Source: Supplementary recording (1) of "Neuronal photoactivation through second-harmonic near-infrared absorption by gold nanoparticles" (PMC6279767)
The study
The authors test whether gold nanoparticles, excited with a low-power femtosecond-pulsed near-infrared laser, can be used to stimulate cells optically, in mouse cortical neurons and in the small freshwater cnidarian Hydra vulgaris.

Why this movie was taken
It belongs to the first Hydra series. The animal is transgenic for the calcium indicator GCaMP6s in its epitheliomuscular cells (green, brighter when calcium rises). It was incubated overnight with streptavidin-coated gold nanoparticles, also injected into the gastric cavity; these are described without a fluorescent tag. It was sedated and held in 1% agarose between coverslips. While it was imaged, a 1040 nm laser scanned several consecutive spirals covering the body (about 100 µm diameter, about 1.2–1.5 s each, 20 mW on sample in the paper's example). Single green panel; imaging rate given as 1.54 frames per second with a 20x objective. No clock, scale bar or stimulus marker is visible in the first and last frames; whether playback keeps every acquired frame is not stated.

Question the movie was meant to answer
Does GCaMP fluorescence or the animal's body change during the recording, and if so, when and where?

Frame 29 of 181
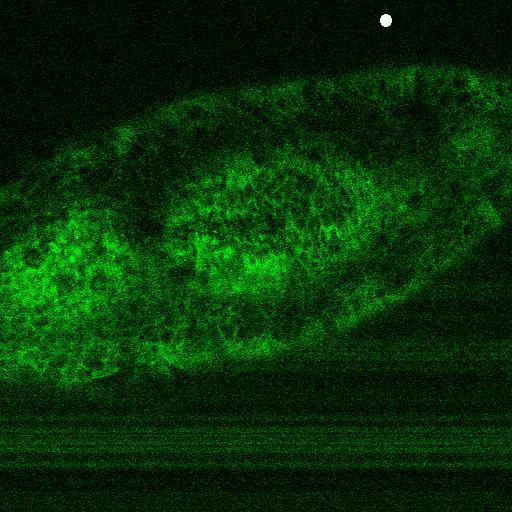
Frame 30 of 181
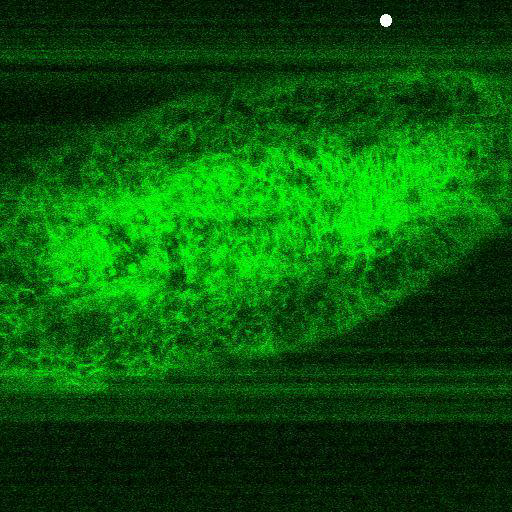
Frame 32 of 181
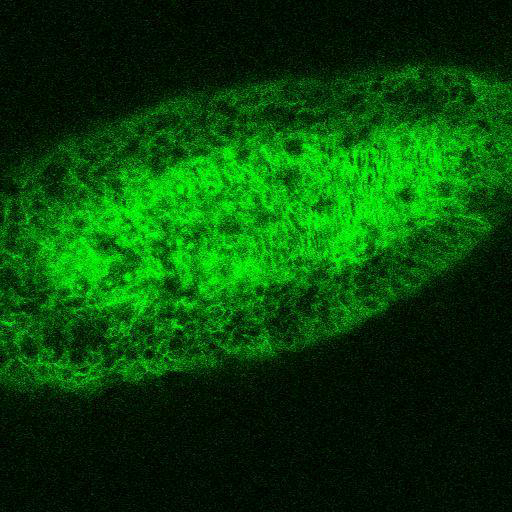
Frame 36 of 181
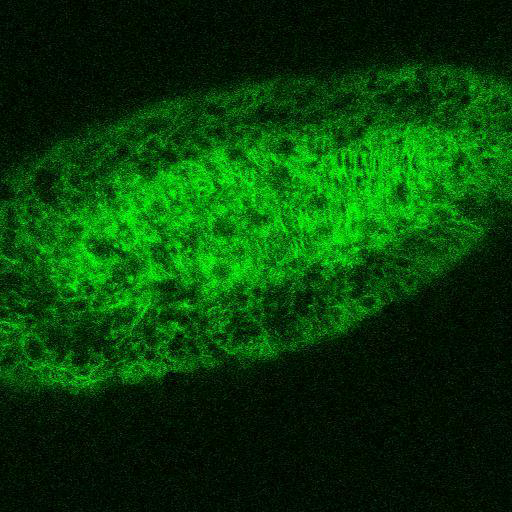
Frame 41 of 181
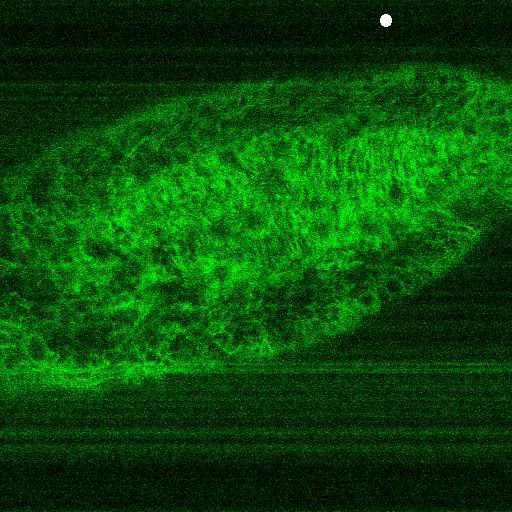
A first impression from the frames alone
The brightest activity may be confined to one depth or tissue layer. Seen: the band has a fairly sharp border. Inside it, GCaMP6s is very bright with fine cross-axis striations. The margin outside is dimmer, with large rounded dark pockets. Inference: in a near-tangential cut through a curved tube, the centre samples deeper tissue and the margin more superficial tissue. The band could therefore be the basal muscle level or the endoderm, and the margin outer vacuolated ectoderm. That would make circumferential endodermal fibres a stronger candidate for the striations than my notes allowed. Co-activation of both muscle layers would also help explain the small outline change, though agarose could do the same.

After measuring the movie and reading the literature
Bright muscle band probably marks a depth border
In one laser-stimulated Hydra, the centre of the optical slice became two to three times brighter than the edge along a border that mostly stayed put, probably because centre and edge lie at different depths or tissue layers; the edge lit up too, so activity was not confined to one layer.

No layer was identified in this movie: there is no z-stack, no layer marker, and the paper does not say which layer expresses the indicator. What follows is one animal with two rises.

A Hydra body wall has two muscle-bearing epithelia: an outer ectoderm with fibres along the body and an inner endoderm with fibres around it. A flat optical slice near the surface of such a tube cuts deeper tissue in the centre and more superficial tissue at the edge. Does the bright band mark one of these depths?

The band is real. Before the response, centre and margin are about equally dim (ratio 0.90). From frame 32 to 59 the centre is 2.2-2.7 times brighter, without meaningful saturation. The change is a step rather than a ramp in 43 of 48 strip-periods, and the border moves 10 px or less in 13 of 16 strips while the band goes through a five-fold fade. Five strip-periods and three strips disagree, and the border's depth inside the outline is uneven. The ~106 px stimulation spirals do not have this shape. I put a depth or layer border at about 70%.

The stronger claim, that activity is confined there, fails. All 16 margin blocks rise, 1.7- to 7.2-fold. Glow outside the animal is only about 4 counts and margin texture gains amplitude, so bleed from the band is not the main source. The second rise is relatively larger in 16 of 16 margin blocks, but faster decay holds in only 11 of 16, so I withdraw a difference in decay.

Which layer is bright stays open. Cross-axis striations, about 7 px apart, appear on the right of the band and are absent there before stimulation. Direction favours endoderm. Coarse spacing and loss of the fine-scale signal by frames 53-59 favour pleats of a shortened wall; cross-axis texture in late relaxed frames points back to fibres. Tissue also moved: the body widened about 8% and band texture cannot be matched before and after, so brightness at a fixed pixel is not pure calcium. I give endoderm 40%, basal ectoderm 30%.

The source paper prints the band in Fig. 4c II-III without discussing it in the passages read; the supplement adds only captions. The panel labelled late recovery resembles a pre-stimulus frame by eye. The other movie shows single cells and cannot test this. Endodermal activity during contractions and coactive layers are already reported (PMC7452734).

So the image is confirmed, a layered reading plausible but untested, exclusivity rejected. A fast z-stack or layer-specific indicators would decide.

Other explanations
1. Basal ectoderm (band) versus apical ectoderm (margin), one layer, ~30%. For: same concentric geometry; source says only 'transgenic epithelial cells' and actin promoter. Against: ectodermal muscle processes are longitudinal, so cross-axis stripes would have to be folds.
2. Stripes are contraction pleats rather than fibres, ~55% for the stripes alone. For: strongest just after contraction, mostly gone at fine scale by frames 53-59; ~6.7 um spacing seems coarse for cells with commonly ten or more processes (comparison inferred). Against: cross-axis tiles at 67% in relaxed frames 160-170, spectral ratio 2.1 at 7-10 px, though the plane may differ.
3. Movement of tissue through the plane: contributes surely, sole cause ~10%. For: texture mismatch, width +8%. Against: rise within one or two frames of the marker, then a smooth fade under a mostly fixed border.
4. Out-of-focus bleed from band as main source of margin signal, <10%: outside halo 4 counts, margin fine texture doubled or more.
5. Laser or nanoparticle footprint, ~7%: band lacks the shape of the spirals, but particles were untagged so their distribution is unknown.

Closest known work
Nearest opened: PMC7452734 (passages). Separate ectoderm and endoderm GCaMP6s lines; whole ectodermal musculature active at contraction, endodermal activity also increased during contractions; cites Szymanski & Yuste 2019 for layers becoming coactive in sustained contraction. Same: both layers can be active at contraction. Differs: no nanoparticle stimulus, and it leaves simultaneous two-colour imaging of both layers to the future. Left as new here: only a single-plane border in one stimulated animal, layer unassigned.
PMC5576072 (opened, passages): endodermal muscle processes perpendicular to the body axis, ectodermal along it. Same: expected stripe direction. Differs: F-actin in budding, no calcium.
Szymanski & Yuste 2019 (Curr Biol): known only through PMC7452734; not returned by search.
PMC11925399 and PMC10942621 (not opened; abstracts only): ectodermal fibre contractions in regeneration; two separate nerve nets.

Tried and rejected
Faster decay in the margin: first supported by pooled zones (band 31, upper margin 21, lower 23 frames), but per block only 6 of 8 upper and 5 of 8 lower were faster, with lower-margin values up to 62 and one failed upper fit at 272; withdrawn.
Outline by fixed low threshold: inflated by glow; width re-measured at 20 counts.
Whole-box structure tensor: averaging mixed row noise and motion; replaced by single-frame tiles and spectra.
Frame-29 oval as pre-existing structure: oval 13-14 versus ring 9.4-10.6 before stimulation, but a shifted mask gave equal contrast (1.78 versus 1.78); not used.
Onset order: frames 29-31 carry laser stripes and raster delay; cannot be resolved.
Threshold-crossing border sharpness: many 80% crossings failed; replaced by step-versus-ramp fits.
Fixed-position F/F0 mixes calcium with movement.

